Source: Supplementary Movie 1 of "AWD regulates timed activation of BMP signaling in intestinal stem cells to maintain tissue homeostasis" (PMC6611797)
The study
The authors work on intestinal stem cells (ISCs) of the adult female Drosophila midgut. They feed flies the bacterium Ecc15, which triggers a regenerative response in the gut, and study how the BMP type I receptor Thickveins (Tkv) is controlled in ISCs during that response.

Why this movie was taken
It is part of the basic description of Tkv in ISCs after infection, as a live complement to fixed, stained guts. A GFP-tagged Tkv (green, the only channel) is overexpressed for 6 days with an ISC-specific, temperature-controlled driver (esgG4, Su(H)GBEG80, tubG80ts); no other gene is altered. Flies were fed Ecc15 for 20 h, then the intestine was dissected, held in low-melting agarose in insect medium and imaged ex vivo on a confocal microscope (40x objective). Single panel; one frame every 30 s for about 45 min. The printed clock is minutes:seconds from the start of imaging, not from infection. No scale bar; pixel size not given.

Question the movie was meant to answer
Where is Tkv-GFP found in ISCs of an infected gut, and does its distribution change over time?

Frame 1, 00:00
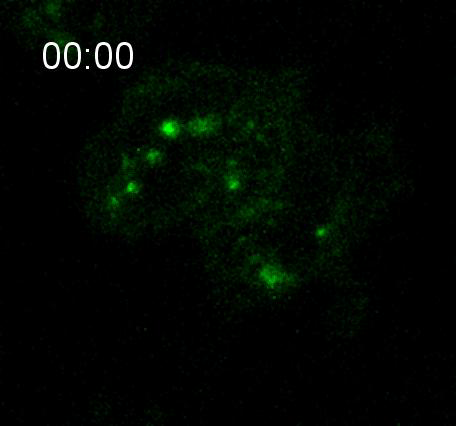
Intestinal stem cells sit at the base of the midgut epithelium and divide to replace enterocytes damaged by infection. Tkv is one of their BMP sensors. In the standard picture, a ligand such as Dpp brings Tkv together with the type II receptor Punt at the plasma membrane, and Tkv then phosphorylates Mad, which enters the nucleus and changes transcription. Endocytosis shapes how long the receptor signals: in wing discs, internalisation is needed to start Dpp signalling, and sorting into multivesicular bodies ends it [PMC12310002]. The movie asks where Tkv resides, and whether it moves, in stem cells responding to Ecc15.

At this moment, much of the concentrated Tkv-GFP appears to be inside the cells. A small group of adjoining stem cells, probably two or three, carries several discrete puncta of differing size and brightness, plus broader patches that may be clustered vesicles or Golgi/ER cargo. The rest of the receptor forms a weak haze through the cell bodies, with darker areas that are probably nuclei. The free edges carry no bright rim, but a faint, patchy band already marks where the upper and lower cells meet, possibly receptor in their apposed membranes. The puncta are probably endosomes or lysosomes, but no compartment marker confirms this. Six days of overexpression could itself load the secretory and degradative pathways, and without an uninfected control the pattern cannot be credited to infection.

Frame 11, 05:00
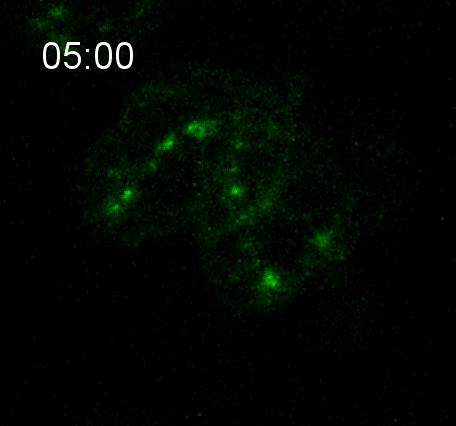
The stem cells keep Tkv in the same long-lived internal compartments over these five minutes, with no visible shift of receptor to the plasma membrane. Most puncta hold their order along the edge of the dark, probably nuclear, area, and persist from one 30 s frame to the next. That suggests large, slow organelles such as late endosomes or lysosomes. Golgi is also possible, since Drosophila cells scatter it as separate small stacks. Small transport carriers usually move too fast to follow at this interval.

The brightest punctum closes on the neighbouring patch until the two nearly touch at 04:30. In the single step to 05:00 it becomes dimmer and elongated and sits lower along the arc, while the patch sharpens. Tkv could have passed between them by brief fusion or exchange, but the pattern across all the cells changes more in this step than in any earlier one, so a focus change probably explains much of it. In the adjoining cell, the large patch becomes more compact and a small punctum broadens, perhaps by clustering.

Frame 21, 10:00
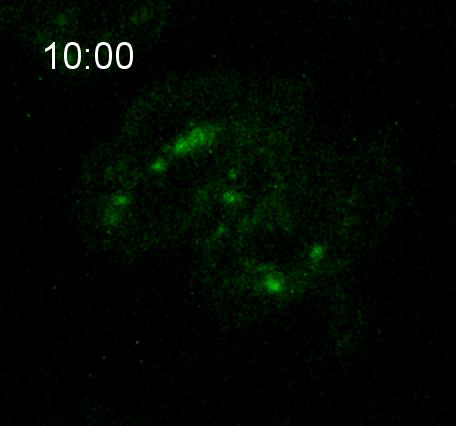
The stem cells are now probably remodelling and exchanging material between Tkv compartments, within a layout that otherwise holds. Along the nuclear edge of the upper cell, the punctum beside the large patch fades and stretches by 06:00, then lies close against the patch by 08:30. At 09:00 a thin process runs from the patch along the arc, and by 10:00 one elongated body fills that stretch, with a separate punctum beyond it. Tubulation followed by docking or fusion would fit endosomes, where tubules sort receptor for recycling, but Golgi elements can also join. Membrane continuity is not resolved, and the abrupt last step coincides with a probable focus change.

A narrow curved band of Tkv runs between the adjoining cells in every frame up to 09:30, roughly two to three times brighter than the haze beside it. A line this continuous fits receptor in the two apposed membranes better than cytoplasm squeezed between nuclei, although an organelle beneath the surface could look similar. It blurs at 10:00 with the focus change. It fluctuates without a steady rise, so it looks like a standing contact pool rather than new delivery to the surface.

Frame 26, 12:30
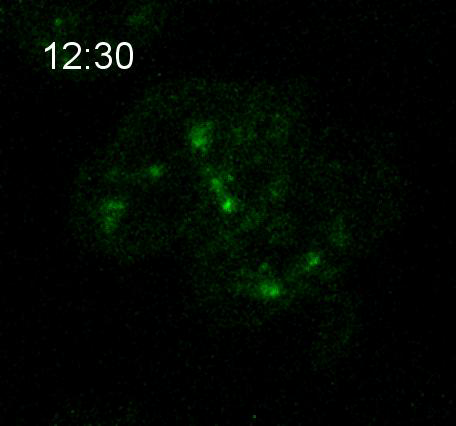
The upper stem cell now appears to move or reshape Tkv-carrying membrane between two internal compartments. The elongated body on the nuclear edge lasts to 10:30 and shortens by 11:00. At 11:30 a straight, faint strand spans most of the distance from this patch to the central punctum. By 12:00 it has faded beside the patch, and by 12:30 a second punctum lies against the brighter central one, with a gap behind it.

This order fits a tubule, probably drawn along microtubules, that broke near the patch and gathered at the central compartment. Endosomes sort receptors through such tubules, though Golgi elements also form them. The strand appears within one 30 s step, so its direction of growth is unknown, and membrane tilting into focus could mimic it.

The shortening makes lasting fusion in the earlier elongated body less likely. Other large puncta largely persist, and Tkv still does not build up at the surface.

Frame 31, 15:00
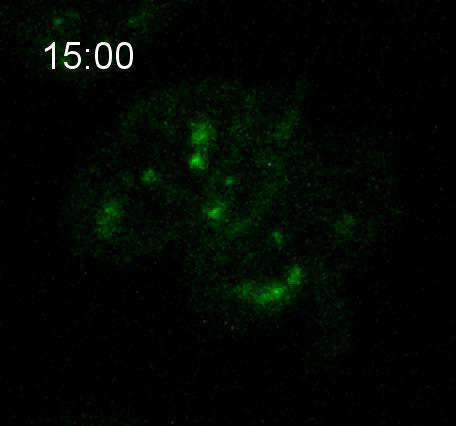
The upper stem cell now carries a Tkv-rich compartment back the way it apparently came. The punctum beside the central one at 12:30 is stretched toward the large patch at 13:00 and lies against it by 13:30. The patch and central punctum stay nearly in place, so tissue drift does not explain this. Reversible travel within about a minute suggests motors on microtubules, and means the earlier gathering at the centre was not lasting delivery. The punctum dims at 14:30 but is distinct again at 15:00, so docking fits better than complete fusion. Also at 14:30, another punctum on the nuclear edge briefly stretches toward the patch, possibly as a tubule or by exchange, then rounds up.

In the adjoining cell, a punctum approaches the large patch from about 14:00, and the two form a nearly continuous crescent by 15:00. This could be endosome clustering or Golgi elements aligning; fusion is unresolved. Tkv still shows no surface build-up.

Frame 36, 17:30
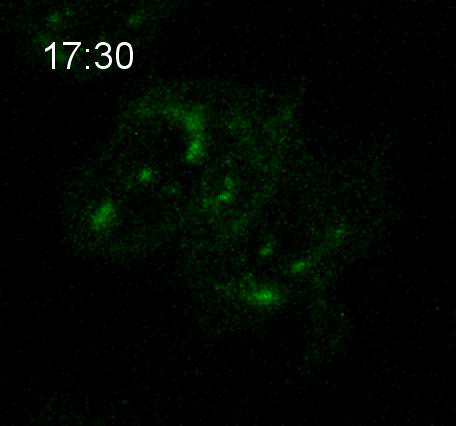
The stem cells keep bringing Tkv compartments together and separating them again, which fits transient docking or brief exchange better than steady merging. In the upper cell, the central punctum and its small neighbour appear as one brighter body at 15:30 to 16:00, stretch at 16:30, and are two dimmer puncta by 17:00. In the adjoining cell, the crescent opens at 15:30, closes from 16:00 to 17:00, and opens again by 17:30, so its earlier assembly was not lasting fusion.

The large patch in the upper cell changes more progressively. It absorbs or hides its attached punctum at 15:30, has a small punctum beside it at 16:00, hooks at 16:30, and by 17:00 to 17:30 extends as a fainter arc around the dark, probably nuclear, area. This could be tubulating endosome or Golgi membrane spreading along the nucleus, although a focus shift could expose membrane already there. Tkv still does not build up at the surface.

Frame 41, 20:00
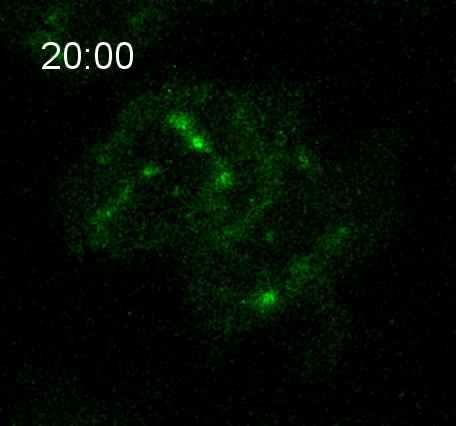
The upper stem cell takes apart the Tkv-carrying arc that had extended from its large patch, so that spread along the nucleus was short-lived. By 18:30 the arc has resolved into two closely paired puncta and a small separate punctum at its far end. That small punctum appears further around the cell edge at 19:00 and, faintly, at 20:00. Fission of a tubulated endosome would fit, as would Golgi elements separating or membrane leaving focus.

The central punctum shuttles: it lies farther from the patch at 18:30, back at 19:00 and away again at 19:30. At 20:00 the bright punctum is nearer the patch, having returned or been replaced by the fainter one there. Such reversals again suggest motors pulling in both directions along microtubules.

Elsewhere in this cell, a compact patch thins into a streak at 20:00, while the adjoining cell's patch condenses. The haze brightens by more than half in that same step, and the empty background rises with it, so this is an imaging change, not receptor release or surface delivery. A refocus at that moment could also account for part of the two shape changes.

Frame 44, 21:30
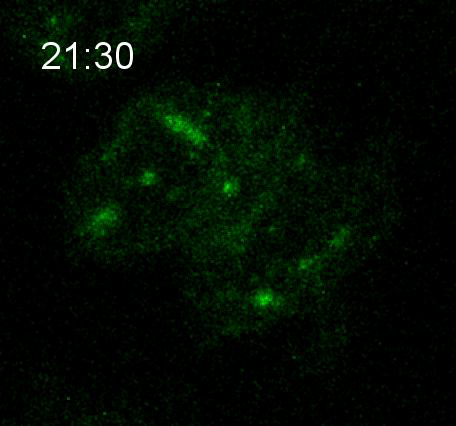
The upper stem cell splits and regathers its Tkv compartments within 90 s. The bright punctum touching the large patch at 20:00 is replaced at 20:30 by two small puncta just off the patch's end. By 21:00 they form a foot on the patch, and by 21:30 there is one evenly bright bar with no distinct punctum. Brief fission followed by fusion, with receptor spreading along shared membrane, would fit. So would small endosomes docking on a larger one, or a Golgi stack turning edge-on, and a focus shift could also smooth the bar. Since earlier joins came apart, lasting fusion is not established.

The central compartment draws in its tail and rounds up by 21:00, leaving a faint spot behind that fades. On the opposite side of the dark, probably nuclear, area, the streak shortens into a broad patch, so its thinning at 20:00 was reversible, perhaps a retracting tubule. The adjoining cell's bright patch holds its place. Tkv remains largely internal, without surface build-up.

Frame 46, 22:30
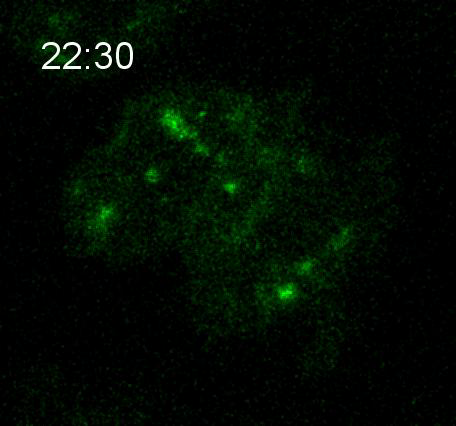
The upper stem cell redivides the Tkv-carrying bar it had just assembled, so the smooth bar at 21:30 was not a stable fusion product. By 22:00 its outer end brightens while the end nearest the central punctum tapers. By 22:30 a compact patch is left with a small body just beyond its tip. A fainter spot lies between that body and the central punctum from 22:00, and the central punctum itself barely moves. A tubule pinching into pieces would fit, as would docked endosomes or Golgi elements separating. A thin link could still run out of focus.

In the adjoining cell, the bright compartment that had held its place now shifts toward its neighbour along the arc. It stretches that way at 22:00 and is compact again, and closer, at 22:30. The neighbour stays put, so this is not tissue drift. Motor transport is likely, although receptor redistributing within one larger organelle could look similar, since faint signal remains behind. No Tkv accumulates at the surface.

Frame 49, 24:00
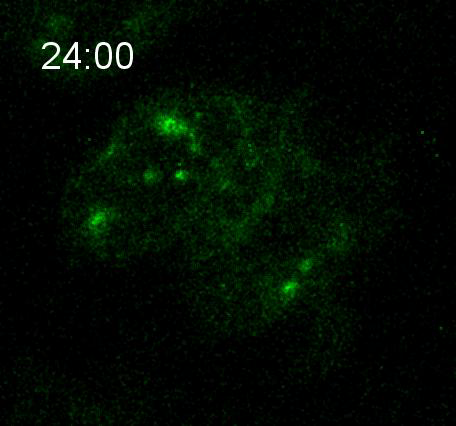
The upper stem cell now sends its central Tkv compartment on a sustained run, after the shuttling seen before. The punctum leaves its position in three successive steps that get longer, passes below the large patch's tail at 23:30, and stops beside the punctum on the far side by 24:00. That second punctum and the patch barely move, so this is not drift. Motor transport along microtubules, probably of an endosome, fits best. A faint spot remains near the starting point, so part may have stayed behind, or a different punctum may have come into focus. The route crosses part of the dark area I called nuclear, so the nucleus is either smaller than I assumed or lies above or below this path.

The patch regains its tail, making the division at 22:30 reversible or only apparent. A short streak also appears along the cell's outer edge from 23:30. It could be cortical membrane or a tubule, but it is too local to show receptor build-up at the surface.

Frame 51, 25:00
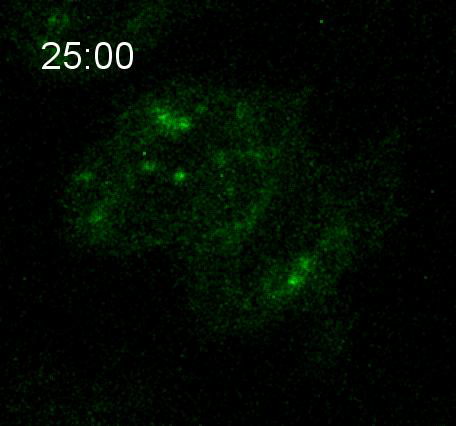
The upper stem cell extends a Tkv-carrying tubule from its large patch and loses it again within a minute. The short hooked tail straightens by 24:30 into a thin strand at least twice as long. By 25:00 the strand is gone and a bright lobe sits where its base was, as if membrane had been pulled back. Endosomal tubulation without release of a carrier would fit, but the strand could also have pinched off or left focus.

The punctum that made the long run now lingers near its new neighbour without merging, so its arrival led to neither docking nor fusion. The streak on the cell's outer edge is replaced by a small punctum farther along that edge, advancing slightly by 25:00. This favours a moving carrier over cortical membrane.

In the adjoining cell, two compartments draw into one rod-shaped body, perhaps another transient contact. The patch at the upper cell's far end fades, possibly through defocus. Tkv still does not build up at the surface.

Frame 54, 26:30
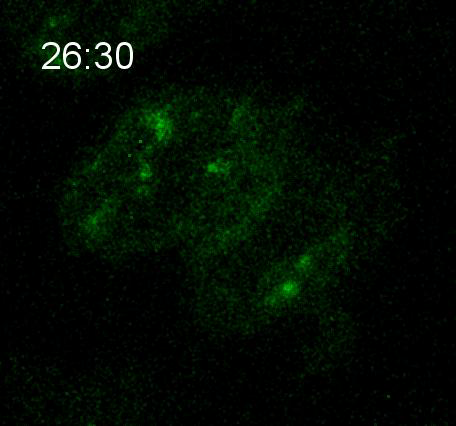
The upper stem cell now probably sends the Tkv compartment that made the long run back toward the cell centre. The punctum stays put through 25:30, bulges on its central side at 26:00, then sits well toward the centre by 26:30 with fainter signal ahead of it. The abrupt step after a two-minute pause fits motors re-engaging on microtubules, with membrane perhaps drawn out first. Nothing bright remains at the pause site, but another punctum coming into focus could mimic the return.

Its former neighbour is joined by a second punctum from 25:30, through fission or entry into focus. The large patch draws in its lobe by 25:30, then reaches toward this pair instead of the centre, without resolved contact.

In the adjoining cell, the rod lasts to 26:00 and separates into two unequal bodies by 26:30, so this was another reversible association. The edge punctum fades, leaving its fate unknown. Tkv still does not build up at the surface.

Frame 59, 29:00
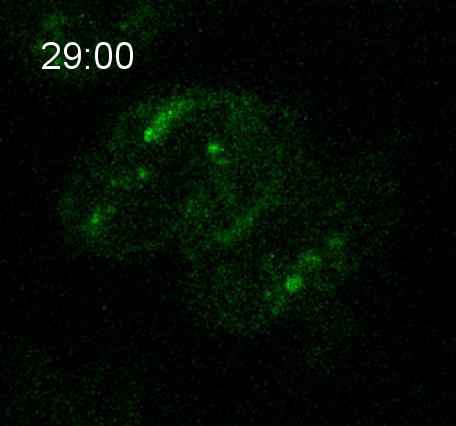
The upper stem cell remodels its largest Tkv compartment quickly after a quieter spell. The patch changes from irregular to compact by 28:00, then stretches along the cell edge within one 30 s step, with a faint tail trailing toward the pair of puncta. By 29:00 the tail is gone and that end of the rod is bright, as if membrane had been drawn back. Tubulation of an endosome would fit, but so would a Golgi disc or cluster turning edge-on.

The punctum that returned to the centre pauses until 27:30, then appears nearer the pair at 28:00, leaving a fainter spot behind. It is back at 28:30 and shifted toward the cell edge at 29:00, while the pair's steadier punctum stays put, so motor-driven reversals remain likely. The pair's second member moves away and fades.

In the adjoining cell, the two bodies align into a rod by 28:30, then resolve into one round compartment and fainter patches. The diffuse band between the cells persists, narrowing somewhat, so a contact pool remains possible, but it does not clearly strengthen.

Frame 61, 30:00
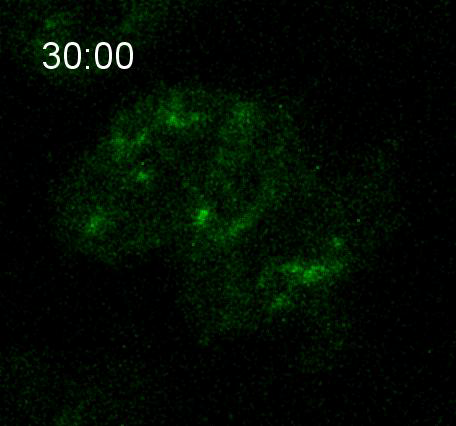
The upper stem cell now sends its central Tkv compartment across the cell toward its neighbour, the longest run yet in that direction. The punctum covers similar distances in the two 30 s steps and stops beside the end of the band between the cells, while the pair's steadier punctum stays put, so drift is unlikely. Motor transport along microtubules fits, although exchange of similar puncta in focus cannot be excluded. The run could bring receptor toward the contact, but the punctum stays distinct and the band does not brighten, so insertion into the membrane is not shown.

The large rod fades by 29:30, with a bright tip separating, and by 30:00 is two patches with a gap between them. Endosome fission or dispersal of Golgi elements would fit, though a connection may lie out of focus. In the adjoining cell, the round compartment and its neighbours form a rod at 29:30, then a differently oriented bar with a separate patch. Much of the pattern across the cells changes together in the step to 30:00, so a focus change may contribute to both rearrangements.

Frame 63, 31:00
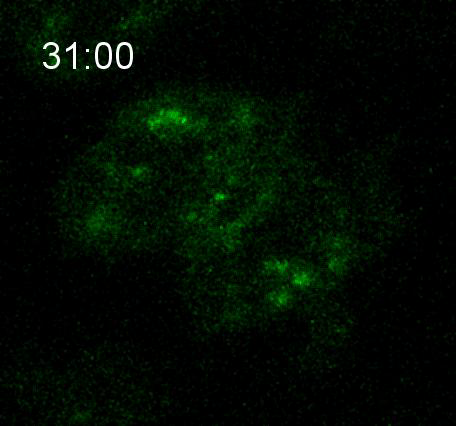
The upper stem cell now regathers the Tkv compartment it had split along its edge. At 30:30 the main patch is dimmer, while a punctum with a short tail lies in the gap, nearer the patch. By 31:00 the outlying patch is gone and one bright arc has formed. This order fits motor-driven return and docking of the separated membrane. Fusion is unresolved, and better focus could exaggerate the brightening.

The punctum that ran toward the neighbouring cell dims and shifts slightly at 30:30. By 31:00 a smaller, sharper punctum lies back toward the interior of the upper cell, separated from the band by a dark gap, with a fainter one near the earlier stop. It may have turned back, perhaps leaving part behind, or another may have come into focus. The band does not brighten, so the run still shows no delivery to the contact.

In the adjoining cell, the bar extends a hook toward an outlying spot at 30:30, then resolves into separate bodies, another transient association. Tkv remains mainly internal.

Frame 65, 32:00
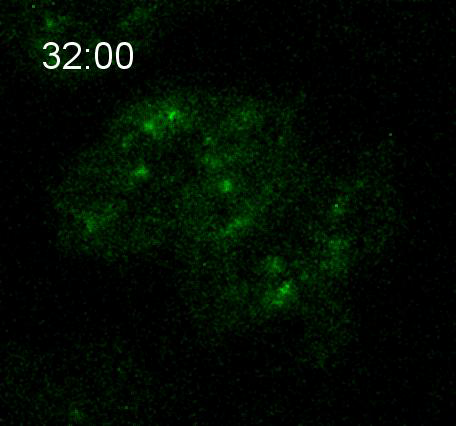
The two stem cells hold Tkv along the curved band between them without measurably adding to it. The band looks stronger at 31:30 and a sharper segment stands out at 32:00, but it stays about twice as bright as the haze on either side, as it has been since the movie began. So this is fluctuation or focus, not new receptor gathering at a contact. Such persistence fits Tkv in the two apposed membranes, though an organelle or membrane sheet lying beneath them remains possible.

The nearby central punctum does not visibly feed the band. It stretches away from it at 31:30, and at 32:00 is round and farther off, with a dark gap between.

The upper cell's arc divides into two unequal bodies by 31:30, partly bridged again at 32:00 with a small punctum beyond, so the regathering was not stable. In the adjoining cell, two of the three bodies draw into one elongated compartment that lasts both frames; docking or fusion is possible. Most concentrated Tkv remains internal.

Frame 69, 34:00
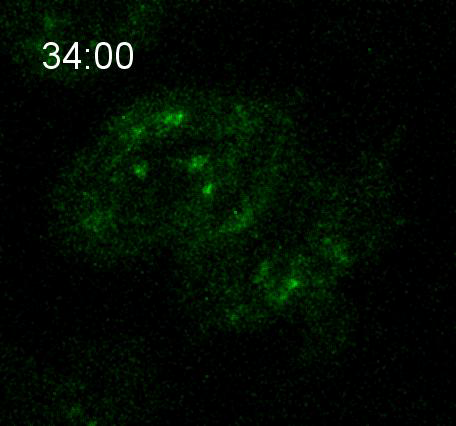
In the two stem cells, the Tkv band between them becomes uneven, with signal concentrated in the half nearest the notch in the group's outline. From 32:30 to 33:30 that half is about 2.5 to 3 times brighter than the haze beside it, while the far half is mostly about 1.5 times. It draws out into a shallow curve by 33:30, then is shorter, broader and back near twofold by 34:00. Receptor could be redistributing along a contact, but tilting of the membrane through the focal plane would look the same, and the near half does not keep brightening.

The central punctum still does not feed the band. It dips toward it at 32:30, elongates from 33:00, then moves back toward the cell interior by 34:00. A diffuse patch beside it shifts inward by 33:00 and condenses by 34:00. A third punctum nearby stays put, so active transport is more likely than drift, though better focus could sharpen the patch.

The upper cell's edge compartments line up as a nearly continuous chain at 33:30, then separate again. The adjoining cell's elongated compartment rounds up by 33:00 and stretches again by 34:00, so its shape at 32:00 was not stable.

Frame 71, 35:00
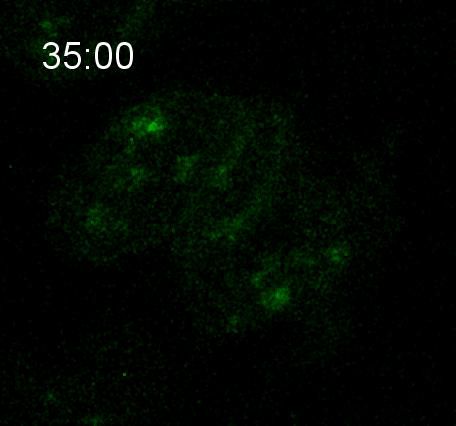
The upper stem cell now appears to draw its two edge compartments of Tkv into one. Both are distinct at 34:30, the smaller having brightened. By 35:00 a single compact body with a diffuse flank lies between their former positions, which fits convergence along microtubules and docking. The join falls in a step where imaging changes across all the cells, and earlier joins came apart, so both its speed and any fusion are uncertain.

The small central punctum probably moves sideways by 34:30, away from its earlier path, while the neighbouring patch fades in place and partly recovers by 35:00. Receptor could instead have passed between them, or different puncta come into focus. The moved punctum then holds position but dims.

The Tkv band between the cells lengthens again at 34:30 and looks weaker at 35:00. Haze, puncta and the empty background all drop together in that step, and the band stays about twice as bright as the haze beside it, so the detection changed and this is not internalisation. In the adjoining cell, the elongated compartment rounds up by 34:30 and stays compact, another reversal of shape. Most concentrated Tkv remains internal.

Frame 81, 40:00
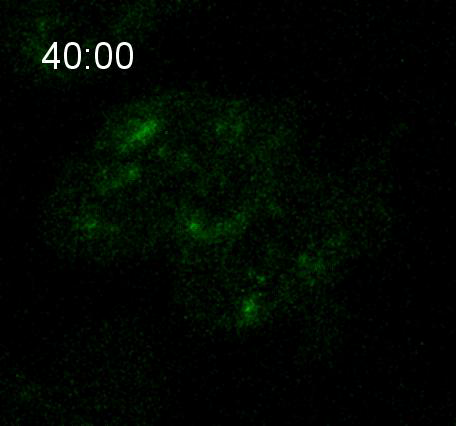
The upper stem cell now sends its central Tkv compartment to the end of the band between the two cells, a run slightly longer than the one at 29:00 to 30:00. The punctum moves outward at 35:30 and again by 36:00, pauses at 36:30, and by 37:00 reaches the notch where the cells meet at the group's edge. It stays there to 38:30, then slides inward along the band by 39:30 and partly back at 40:00. Stepwise travel with a pause fits motors on microtubules. From 37:30 signal runs nearly continuously from the punctum into the band, so docking at the contact is possible, but the punctum stays distinct and the band does not brighten, so membrane delivery is unproven.

A dark oval now stands out inside the band's curve. If it is a second nucleus, what I call the upper cell may be two overlapping stem cells, and part of the band could edge that nucleus.

The upper cell's edge body stays compact until 37:30, then stretches into a rod by 39:00, while the smaller body below it also draws out. Both remain separate at 40:00. Another patch flares on the cell's far side around 38:00 and fades. The adjoining cell's compartment extends a tail by 39:00, and its bright part lies at that end by 40:00, suggesting transport or redistribution along the tail.

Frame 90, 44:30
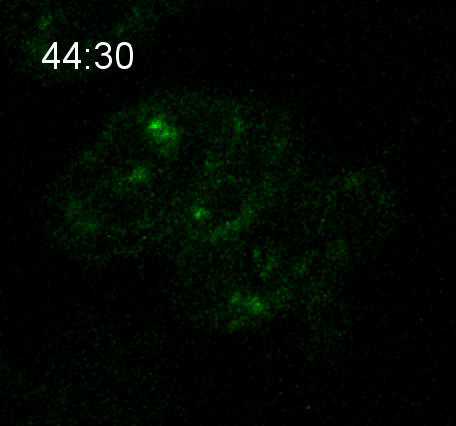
The upper stem cell now turns its main edge store of Tkv from a rod along the cell edge into a compact, two-lobed body facing inward. The rod narrows and lengthens by 41:00, breaks into a bright body with a fainter chain toward the lower compartment at 42:00, is a pair by 43:00, and gathers into a differently oriented bar by 44:00. Endosome tubulation, fission and re-docking would fit, as would Golgi elements rearranging or turning. The lower compartment stays separate.

The punctum that had travelled to the band leaves it again: by 41:00 it lies off the band toward the cell interior, shifts back sideways by 43:00, and still has a gap at 44:30. The band persists without it at its usual contrast, so any docking was brief and brought no visible gain of receptor to the contact. The adjoining cell's compartment stretches, divides and regathers.

Across about 45 min, Tkv stays mainly in mobile internal compartments, with a steady, weaker pool along the band between the cells and no general build-up at the surface. The identity of the compartments, and whether infection causes this pattern, needs organelle markers and uninfected guts.

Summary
Intestinal stem cells sense BMP through Tkv, which binds ligand at the plasma membrane; after endocytosis it can signal, recycle or be degraded. Throughout these 45 minutes, a small group of adjoining stem cells, described here as an upper and a lower cell, holds much of its concentrated Tkv-GFP in a few internal compartments, above a weak cytoplasmic haze. The compartments' overall layout lasts, but they keep moving and reshaping. In the upper cell, a strand appears between two compartments at 11:30, the large patch spreads as an arc around the probable nucleus at 17:30, and a tubule-like strand extends at 24:30 and is gone by 25:00. A punctum makes directed runs at 22:30–24:00, 29:00–30:00 and 35:00–37:00, probably carried by motors along microtubules; the last two end beside the contact with the lower cell. Compartments join and part repeatedly in both cells, which fits transient docking better than lasting fusion. A curved Tkv band runs between the cells from 00:00 to 44:30, about twice as bright as the haze beside it, without a sustained rise. The jumps in overall brightness at 10:00, 20:00 and 35:00 are imaging changes, because the empty background jumps too, and the cells' pattern tends to shift abruptly every five minutes, so events at those steps are the least certain. Neither cell visibly divides.

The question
The movie answers this partly. In these infected-gut stem cells, concentrated Tkv-GFP lies mainly in discrete internal puncta and larger bodies, from 00:00 to 44:30. Its fine distribution changes within 30 s to minutes (11:30–13:30, 22:30–25:00, 29:00–31:00, 35:00–37:00), but its broad distribution does not: free edges carry no bright rim, and the band between the cells, the only likely surface pool, is there from the start. Internalisation from the surface is never seen directly. This movie has no organelle marker. In the paper's companion movie of infected stem cells with LysoTracker, only a minority of Tkv puncta overlap or touch acidic compartments (roughly a fifth, against under a tenth by chance), so lysosomes probably account for some puncta but not most. Its movie of uninfected stem cells also shows bright Tkv-GFP bodies, so puncta alone do not mark infection. Overexpression, ex vivo imaging and apparently one focal plane limit the rest.

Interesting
First, Tkv compartments join and separate repeatedly (15:00–17:30, 20:00–22:30, 30:00–32:00). Brief docking could exchange receptor without merging the organelles, although Golgi rearrangement and focus shifts remain possible. I am moderately sure of the reversibility and unsure of the mechanism. Fast volumetric imaging with Rab5, Rab7, Rab11 and Golgi markers, plus photoconvertible Tkv, would test exchange.

Second, Tkv persists along the band between the cells (00:00–44:30) while the puncta rearrange, and puncta that come close (30:00, 37:00–40:00) leave without brightening it. It could be a stable receptor pool at their contact, perhaps between sister cells, an organelle beneath the membrane, or in part the rim of a second nucleus in the upper cell. I am sure the signal persists, but not that it is at the membrane. A membrane marker, surface-only antibody labelling and endogenously tagged Tkv would help, photobleaching the band would show whether it is replenished, and clonal labelling would test kinship.

Third, a punctum pauses, runs and reverses (22:30–30:00, 35:00–41:00), suggesting opposing motors that could position receptor for recycling or degradation. I am moderately sure. Microtubule depolymerisation, or dynein or kinesin knockdown, followed by pMad staining would test transport and its effect on signalling.

